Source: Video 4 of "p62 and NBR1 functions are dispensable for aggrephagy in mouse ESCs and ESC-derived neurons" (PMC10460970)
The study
The authors use genome-edited mouse embryonic stem cells, and neurons differentiated from them, to examine what the cargo receptors p62 and NBR1 do in aggrephagy, the selective autophagy of protein aggregates. p62 is tagged with mScarlet at its endogenous gene, so it is not overexpressed.

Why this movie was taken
It shows live neurons at day 21 in vitro (DIV21) carrying p62 with a mutated LC3-interacting region (LIR; residues DDDW changed to AAAA), a motif reported to be needed for binding LC3B and FIP200. Companion movies show neurons with wild-type p62. Red is mScarlet-p62; green is DAPGreen, a dye that fluoresces when incorporated into autophagosomes and lysosomes, added 1 h 30 min before imaging. Single two-colour panel, spinning-disk confocal, 63x objective, 37°C. Total time 4 min over 214 frames (about 1.1 s per frame if evenly spaced). No clock or scale bar is printed in the frames.

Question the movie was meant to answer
How is LIR-mutant p62 distributed in the cell bodies and processes of living neurons, how does it behave over time, and how does it relate to the DAPGreen signal?

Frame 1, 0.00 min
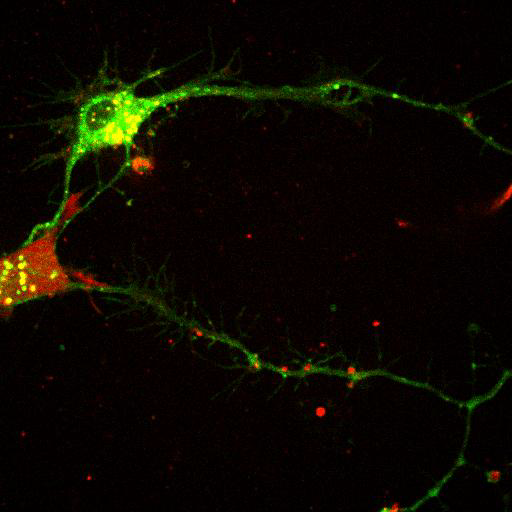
These neurons depend on autophagy to clear aggregated protein, because they do not divide and cannot dilute it. p62 normally polymerises through its PB1 domain and gathers ubiquitinated cargo into condensates. Its LIR then recruits FIP200 and LC3B, so that an autophagosome forms around the cargo and later fuses with lysosomes. Here the LIR is disabled while the other domains remain, so the film tests where p62 goes when this link is missing.

In the upper neuron, DAPGreen fills the cytoplasm and neurites and spares most of the nucleus. Bodies positive for both mScarlet-p62 and DAPGreen crowd beside the nucleus, where late autophagic and lysosomal compartments usually gather. The lower cell body instead has strong diffuse mScarlet-p62, a soluble or finely dispersed pool, plus discrete round double-positive bodies. Along the neurite below, several compact p62 bodies sit at intervals with little DAPGreen of their own, as expected if condensates form but are not enclosed. Similar spots lying off the neurites may be debris or belong to unlabelled processes.

The double-positive bodies suggest that some mutant p62 still reaches autophagic or lysosomal compartments. NBR1 could provide the route: it binds p62 and brings in TAX1BP1, which recruits FIP200 [PMC8410870]. Other DAPGreen spots in the same cells carry little p62 signal, which argues against simple bleed-through, although lipofuscin-like autofluorescence could contribute. Whether any of these bodies move cannot be judged yet.

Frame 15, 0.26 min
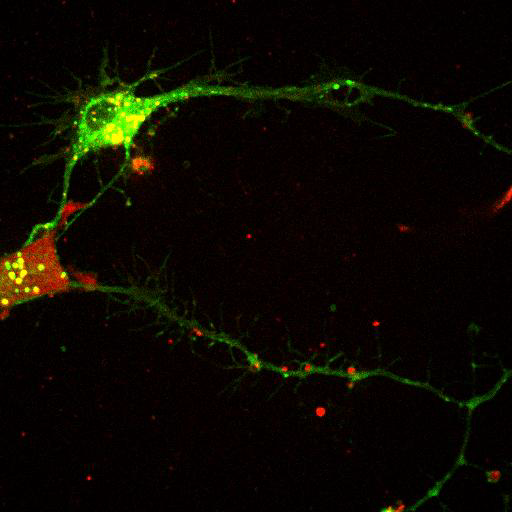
The round bodies positive for both mScarlet-p62 and DAPGreen in the lower cell are mobile. Over 16 s they rearrange, and one shifts outward to the cell's corner and then stays there. These short moves suggest motor-driven transport of membrane-bound compartments such as late autophagosomes or lysosomes, although cytoplasmic flow is possible. The compact p62 bodies along the neurite keep their places, so they probably remain unenclosed or tethered.

In the upper neuron's long process, a bright DAPGreen organelle runs steadily somaward from the distal side and stops at the loop-like swelling by about 0.23 min, just behind a second one already resting there. A third, dimmer organelle sets off from the branch point beyond at about 0.13 min, also toward the soma. Such directed runs fit retrograde, dynein-driven transport of autophagic organelles, and the bright pair carry at most weak p62 signal.

The lower cell's p62-filled protrusions reshape within seconds, like actin-driven ruffles, and filopodia on the neurites also move. This cell may be non-neuronal, with DAPGreen-positive neurites crossing it, so the neurite below, noted earlier, may not be its own.

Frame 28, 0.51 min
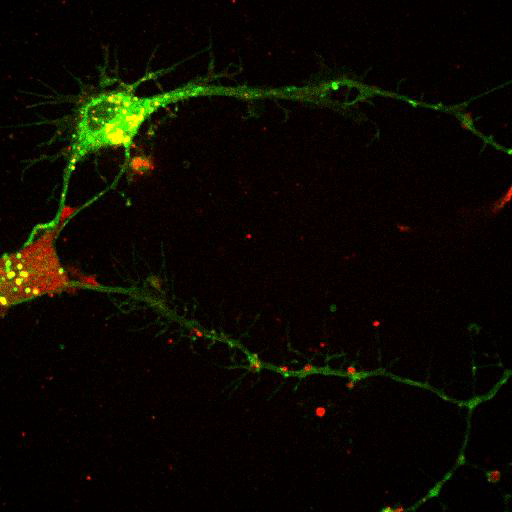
Double-positive organelles are also mobile in the upper neuron. Bodies carrying mScarlet-p62 and DAPGreen at the base of its descending neurite move a short way outward at about 0.4 min, then pause there. Such short runs and stops suggest motor-driven transport of late autophagic or lysosomal compartments that already contain some mutant p62, so p62 in these neurons is not uniformly immobile.

In the long process, the bright DAPGreen organelle that had stopped at the loop-like swelling waits until about 0.4 min, then moves up to the resting one, and the two overlap as a single bright spot by 0.51 min. Whether they are fusing or one is passing the other cannot be told yet. The third, dimmer organelle runs about two-thirds of the way from the branch point before slowing, so somaward traffic continues behind them.

In the lower cell, one isolated double-positive body shifts, dims and disappears, most likely by leaving the focal plane rather than by degradation. The cell's upper p62-filled protrusion narrows, and a faint rounded swelling appears among the filopodia on the lower neurite, perhaps a membrane protrusion.

The compact p62 bodies along that neurite still hold position without gaining clear DAPGreen, consistent with condensates that are not being enclosed.

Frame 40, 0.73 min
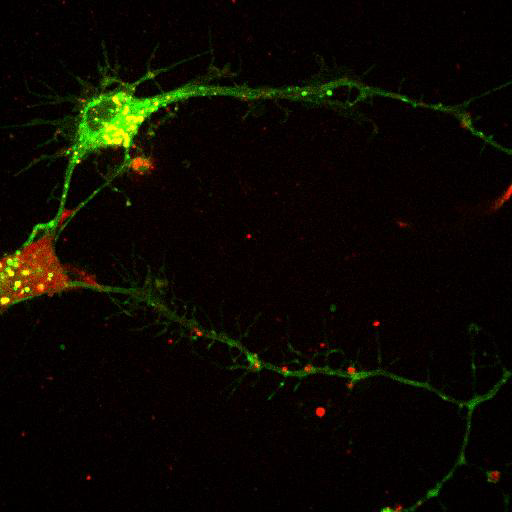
Autophagic organelles in both cells now show independent, directed movement, which favours motor-driven transport over simple cytoplasmic flow. In the lower cell, the double-positive body at the corner edges outward until about 0.58 min, then moves steadily back inward for the rest of the interval. It was therefore not anchored there as its earlier stop suggested. At the base of the upper neuron's descending neurite, the bodies carrying mScarlet-p62 and DAPGreen hold until about 0.66 min and then seem to slip slightly back toward the soma. Competing or alternating dynein and kinesin could explain such reversals, though motors are not labelled here.

In the upper neuron's long process, the overlapped DAPGreen organelles separate by about 0.56 min: the later arrival overtakes the resting one and runs on toward the soma with at most weak p62 signal. They had passed, not fused.

In the lower neurite, a small, dim DAPGreen organelle sets off from near the lower cell at about 0.55 min and travels outward, probably by kinesin. The compact p62 bodies there remain in place without clear DAPGreen gain, so the most obvious moving p62 is on DAPGreen organelles in the cell bodies.

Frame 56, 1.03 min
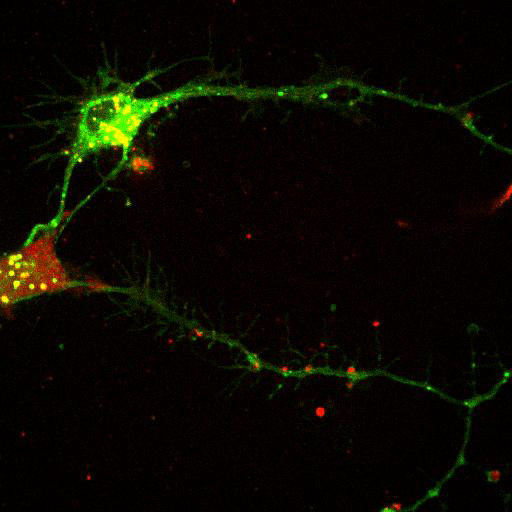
Autophagic organelles in the upper neuron's long process are being carried toward the soma independently of one another, as expected if each has its own motor set. The leading DAPGreen organelle advances well beyond the loop-like swelling, then stalls from about 0.8 min to the end of the interval. The overtaken one stays beside the swelling, slipping only a little somaward. The third, dimmer one keeps advancing in short steps toward the swelling. The bright pair carry at most weak p62 signal. Nearer the soma, a p62-rich body with only modest DAPGreen, still until about 0.9 min, begins to slide somaward.

In the lower cell, the double-positive body near the corner ends its inward run by about 0.8 min, waits, then moves outward again after 0.94 min. This second reversal fits alternating dynein and kinesin pull, or brief tethering between runs. The cell's p62-filled protrusion beside the neurite collapses toward it and the upper one shrinks, probably through actin-driven retraction carrying soluble p62 with the cytoplasm.

In the lower neurite, the dim outward-moving DAPGreen organelle reaches the compact p62 body nearest the lower cell by about 0.9 min and slows there. The compact bodies neither move off nor acquire clear DAPGreen. After a minute they still look like stable, unenclosed condensates, although this is too short to exclude slow capture.

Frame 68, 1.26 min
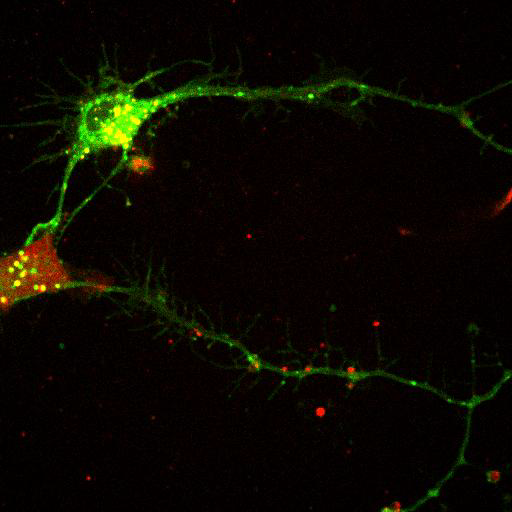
Retrograde traffic of autophagic organelles goes on in the upper neuron's long process, in runs and pauses. The leading DAPGreen organelle resumes and covers most of a longer run toward the soma by about 1.2 min. The trailing one finally leaves the loop-like swelling, makes a shorter somaward run after about 1.07 min, then stalls, while the third, dimmer organelle behind it steps closer. All head the same way over different distances, which fits dynein-driven transport of separate organelles better than bulk flow. Nearer the soma, the p62-rich body with modest DAPGreen also moves somaward, so some mutant p62 is mobile in the process itself.

In the lower neurite, a bright DAPGreen organelle comes through the distal branch point at about 1.13 min and runs without stopping toward the p62-bearing stretch. The dim outward-moving organelle meanwhile leaves the p62 body nearest the lower cell behind and continues outward, so traffic here runs both ways.

In the lower cell, the double-positive body near the corner continues outward to where the neurite crosses, two neighbours draw close without visibly fusing, and the cluster rearranges. Double-positive bodies at the base of the upper neuron's descending neurite creep back to the soma, supporting the earlier reversal.

The compact p62 bodies along the lower neurite stay put without clear DAPGreen gain.

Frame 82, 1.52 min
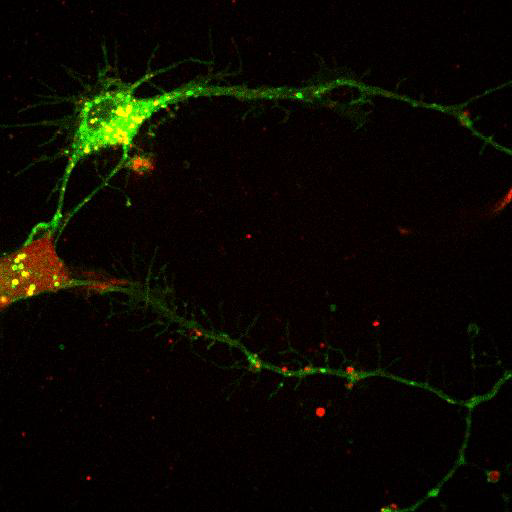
An autophagic organelle now enters the p62-bearing stretch of the lower neurite and runs straight past the first condensate. The bright DAPGreen organelle from the distal branch point moves without stopping, passes the compact p62 body at the swelling near 1.43 min with no more than a second or two of slowing, and by 1.52 min lies well beyond it. The p62 body stays behind, so the two are not stably coupled. That need not reflect the missing LIR: cargo is normally enclosed as an autophagosome forms, and a closed organelle would not be expected to collect a condensate in passing. Small DAPGreen organelles also travel outward along the same stretch.

In the upper neuron's long process, the leading DAPGreen organelle runs on into the base of the process. The trailing one stays stalled until about 1.48 min and then resumes its somaward run, while the third, dimmer one reaches the loop-like swelling by about 1.41 min.

In the lower cell, two double-positive bodies approach the corner body until about 1.43 min, then the group separates, again suggesting individual transport. Its p62-filled protrusion lengthens along the neurite, so the earlier retraction was reversible, consistent with actin-driven remodelling.

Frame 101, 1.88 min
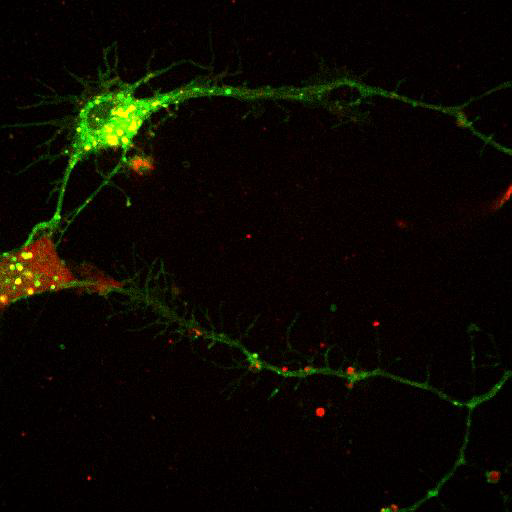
An autophagic organelle now runs past further p62 condensates in the lower neurite and leaves them behind. The bright DAPGreen organelle keeps an almost constant pace, passing one compact p62 body at about 1.57 min and the next near 1.66 min, and reaches the p62-bearing swelling nearer the lower cell at about 1.79 min, where it stops. At roughly 1 µm/s, if the magnification matches the companion movies, this is fast microtubule transport, probably by dynein if the soma lies that way. The condensates remain in place without lasting DAPGreen gain; each brightens only while the organelle is beside it. The stop at the swelling could be a tether, a pause at a branch or simple crowding. Passage without pickup shows that these organelles and condensates are not coupled, but is not specific to p62 lacking its LIR.

In the upper neuron's long process, the leading organelle reaches the soma's edge by about 1.58 min. The trailing one makes its longest somaward run yet, with brief slowing but no reversal and at most weak p62 signal, as expected of dynein-driven transport.

In the lower cell, two touching double-positive bodies separate, so they had not fused. Its p62-filled protrusion shortens and broadens late, consistent with continued actin remodelling.

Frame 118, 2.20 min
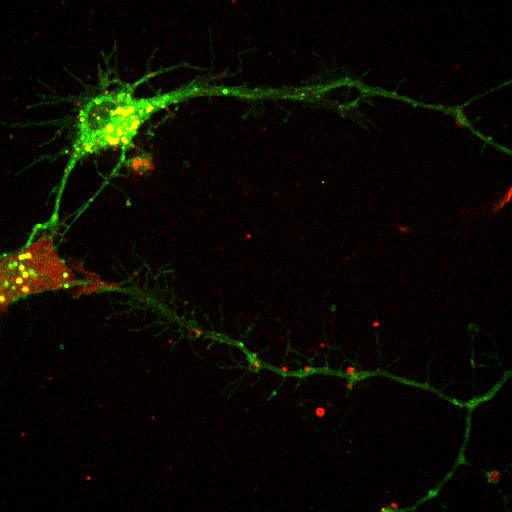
The autophagic organelle that paused at the p62-bearing swelling of the lower neurite now leaves without its neighbour. The DAPGreen organelle stays beside the swelling until about 2.14 min, then runs on toward the lower cell while the compact p62 body remains behind. The stop of about 20 s was therefore a pause or weak, reversible tethering rather than stable capture. The other condensates also keep their places without clear DAPGreen gain, so nothing here shows them being enclosed.

In the proximal part of the upper neuron's long process, a bright DAPGreen organelle almost stops after 1.9 min, with only small shifts, so retrograde transport still alternates between runs and stalls.

In the lower cell, two double-positive bodies move outward and sit side by side where the neurite crosses the cell edge, remaining distinct. The p62-filled protrusion thins into ragged strands, probably through actin-driven retraction of its sheet-like parts.

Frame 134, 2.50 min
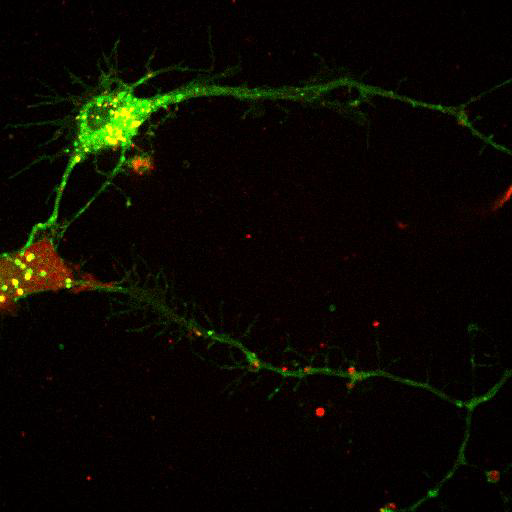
An autophagic organelle in the lower neurite, seen leaving the p62-bearing swelling earlier, runs on toward the lower cell and stops again near another condensate. The DAPGreen organelle covers most of the distance by about 2.35 min, then stays just short of a p62 body that keeps its place. This is its second stop near p62, after running past three other bodies, so brief contact remains possible, but chance stops along the track would look similar. No condensate is carried along or clearly gains DAPGreen.

In the upper neuron's long process, the stalled DAPGreen organelle resumes its somaward run after about 2.2 min, pauses briefly near 2.3 min, and comes close to the base of the process by 2.50 min. A dimmer organelle behind it also sets off somaward. In contrast, a double-positive body at the base of the descending neurite moves outward until about 2.40 min, then pauses, reversing the earlier inward creep. Mutant p62 associated with DAPGreen organelles therefore remains mobile.

In the lower cell, the two corner bodies draw together by 2.40 min but remain distinguishable, so fusion is not shown.

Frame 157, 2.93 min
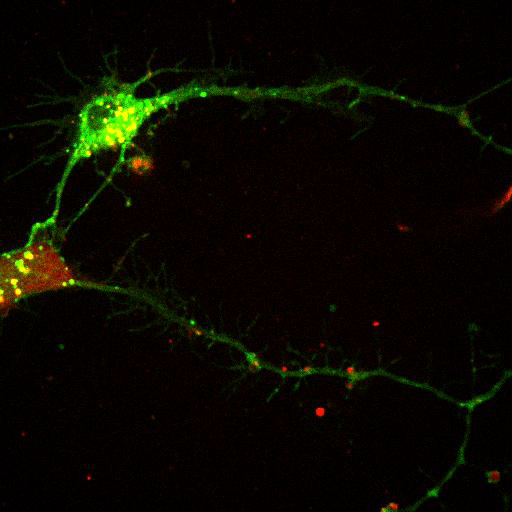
The autophagic organelle in the lower neurite now passes another p62 condensate and still leaves it behind. From its stop on the distal side, the DAPGreen organelle moves alongside the p62 body by about 2.65 min, then slows to a creep on its soma side. The condensate and its neighbours neither follow nor gain lasting DAPGreen, so again organelle and condensate meet without becoming stably coupled.

In the upper neuron, the DAPGreen organelle that had just run in along the long process reverses near its base at about 2.6 min and travels outward again, mainly after 2.70 min, slowing by 2.93 min. It turns back instead of joining the somatic pool, with kinesin probably driving this run. Dimmer DAPGreen organelles farther out keep moving somaward meanwhile, so traffic there is bidirectional. The double-positive body in the descending neurite slips back toward the soma after 2.70 min.

In the lower cell, the two corner bodies overlap and then separate, again not having fused. Its p62-filled protrusion largely retracts, while a thin filopodium-like projection grows nearby.

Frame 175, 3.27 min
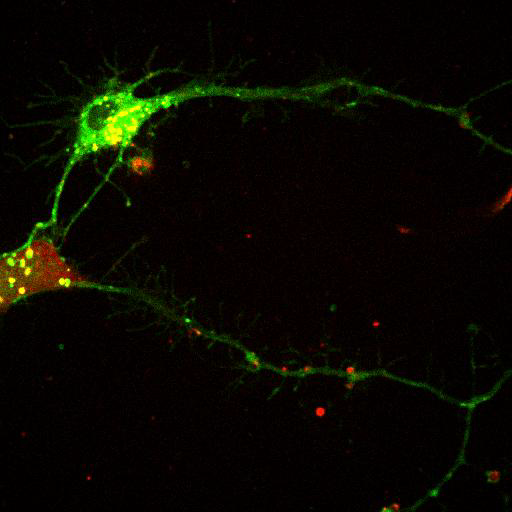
The outward-moving autophagic organelle in the upper neuron's long process reverses a second time. The DAPGreen organelle holds until about 2.99 min, then runs steadily back into the base of the process by 3.27 min, with at most weak p62 signal. Switching between kinesin- and dynein-driven travel explains this better than export.

In the lower neurite, an organelle carrying both mScarlet-p62 and DAPGreen enters from the distal branch point at about 3.0 min and runs inward toward the p62-bearing stretch. Its p62 signal is about as strong as its DAPGreen, unlike the brighter DAPGreen organelle that went before it, so some mutant p62 does travel in the neurite. That earlier organelle, beyond the condensate it passed, creeps only slightly farther somaward. The stationary condensates still gain no clear DAPGreen.

In the lower cell, the crowded double-positive bodies near the process junction spread into separate organelles, so they were clustered rather than fused. A larger one appears apart from the cluster by 3.10 min, pauses, then moves outward after 3.15 min to join the corner group. There the bodies crowd together until only two can be distinguished; overlap, fusion or a focal shift could explain this.

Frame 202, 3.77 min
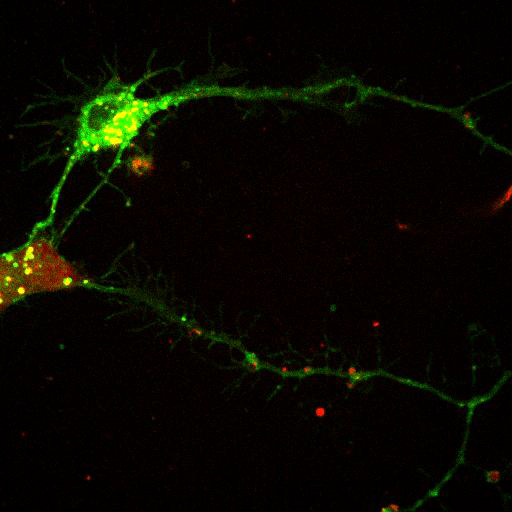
An organelle carrying mutant p62 arrives in the lower neurite and parks beside a stationary condensate. The double-positive organelle from the distal branch reaches the swelling by about 3.44 min and stays there as a separate spot next to the compact p62 body. Just before, between about 3.33 and 3.40 min, the swelling shifts, moving its p62 body by about its own radius; the cause is not visible. The arrest could be tethering, crowding at the swelling or a pause, and the condensate itself gains no clear DAPGreen.

A second p62-carrying organelle leaves the lower cell's corner group and travels outward to the base of the crossing process. It stands apart by 3.34 min, steps farther between 3.53 and 3.61 min, then nearly stalls. Such stepwise movement away from a companion that barely moves fits transport of a separate organelle, with kinesin a plausible driver. The two larger bodies left behind now look like one, by overlap or fusion. Whether the traveller is in the lower cell or the overlying neurite is unresolved.

The earlier DAPGreen organelle beyond the passed condensate creeps only slightly farther somaward. In the upper neuron's long process, the loop-like region opens and its fine projections rearrange, probably through actin remodelling.

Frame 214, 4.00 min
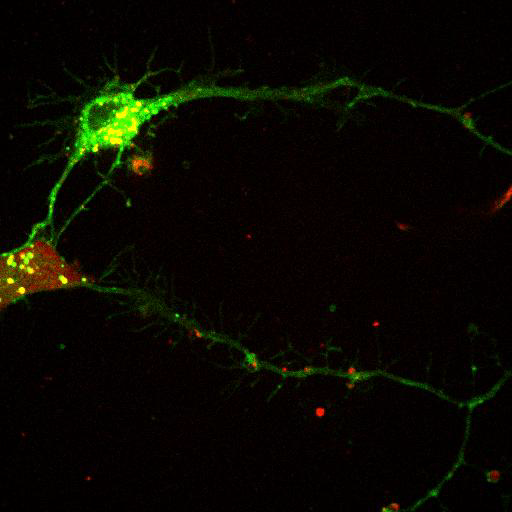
The movie ends with mutant p62 still in distinct populations: on mobile DAPGreen-positive organelles, in stationary neurite condensates, and diffuse in the lower cell. In the lower neurite, the autophagic organelle beyond the last p62 condensate creeps farther toward the lower cell, widening the gap. The double-positive organelle that arrived later stays beside the condensate at the swelling, still a separate spot. The condensates remain behind without clear DAPGreen gain. They have dimmed over the film, but so have p62 spots lying off the neurites, so bleaching explains this better than clearance. All this fits poor enclosure of LIR-mutant p62, but four minutes cannot exclude slow capture.

In the lower cell, the corner body shifts slightly inward and by 4.00 min looks elongated and two-lobed, so its two organelles had more likely overlapped than fused. The small traveller stays near the base of the crossing process, while the double-positive cluster deeper in the cell spreads and rearranges. These organelles probably acquired p62 before filming, by LIR-independent capture such as through NBR1. The many DAPGreen organelles with little p62 signal make bleed-through an unlikely source, although autofluorescence remains possible.

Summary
Neurons rely on autophagy to clear aggregates. p62 gathers ubiquitinated cargo, and its LIR normally links that cargo to FIP200 and LC3B on forming autophagosomes. With the LIR mutated, p62 here occupies several pools. Both cell bodies contain bodies positive for mScarlet-p62 and DAPGreen, the lower cell also holds much diffuse p62, and compact p62 bodies dot the lower neurite. The double-positive bodies make short runs, pauses and reversals, probably motor-driven: one at the lower cell's corner turns inward after about 0.58 min and outward again after 0.94 min. In the upper neuron's long process, DAPGreen organelles with at most weak p62 travel mainly somaward; one overtakes another at about 0.5 min, and the overtaken one reaches the base, runs outward again from about 2.6 min and returns by 3.27 min. In the lower neurite, a single DAPGreen organelle enters at 1.13 min, runs past three p62 bodies without stopping, pauses beside a fourth from 1.79 to 2.14 min and passes a fifth at about 2.65 min. None follows it or lastingly gains DAPGreen. A second organelle, carrying both signals, enters at about 3.0 min and parks beside one condensate from 3.44 min.

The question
The movie answers partly. Distribution is clear at 0.00 min: LIR-mutant p62 is diffuse in the lower cell, overlaps DAPGreen bodies in both somata, and forms compact, mostly DAPGreen-poor bodies along the lower neurite. Behaviour is also clear: comparing 0.00, 0.73, 1.88, 2.93 and 4.00 min, the neurite bodies stay essentially put while the somatic double-positive bodies rearrange. A minority of p62 also moves in the processes, on the organelle that arrives at 3.44 min and on a p62-rich body in the upper process at 0.9-1.25 min. Passage without pickup does not by itself show lost LIR coupling, because closed organelles are not expected to collect condensates, and a companion wild-type movie also shows a DAPGreen organelle passing a p62 spot beside its neurite. The more telling contrast is that in another wild-type movie many neurite organelles carry both signals and move, whereas the brightest movers here are p62-poor. That comparison is between single fields with different cells, and four minutes cannot exclude slow capture. Overlap also does not prove that p62 is inside the organelles.

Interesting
1. Somatic p62 coincides with mobile DAPGreen organelles despite the LIR mutation. NBR1, which recruits TAX1BP1 and through it FIP200 [PMC8410870], could deliver it, or p62 could sit on their surface. Double-positive somatic bodies also appear in the companion wild-type and F408V movies, so they are not a signature of this mutation. Simple bleed-through is unlikely, since many DAPGreen spots carry little p62 signal. I am confident of the overlap, but not of its cause. NBR1 or FIP200 knockout, an untagged control for autofluorescence, and correlative electron microscopy would test this.

2. The lower cell is rich in diffuse p62 with little diffuse DAPGreen, and the upper neuron is the reverse. This could mean a non-neuronal cell, given its ruffling protrusions, or a different autophagic state. The difference is clear; identity is a guess. Staining for neuronal and glial markers after imaging would help.

3. Several p62 bodies sit at neurite swellings or branch points, where organelles sometimes stop: one pauses for about 20 s, another stays for the last half minute. Local anchoring or crowding could explain both, but p62 spots off the neurites are equally still, so some may be adherent debris. Confidence is low. Three-dimensional imaging with a membrane marker, photobleaching recovery and microtubule labelling could distinguish these.

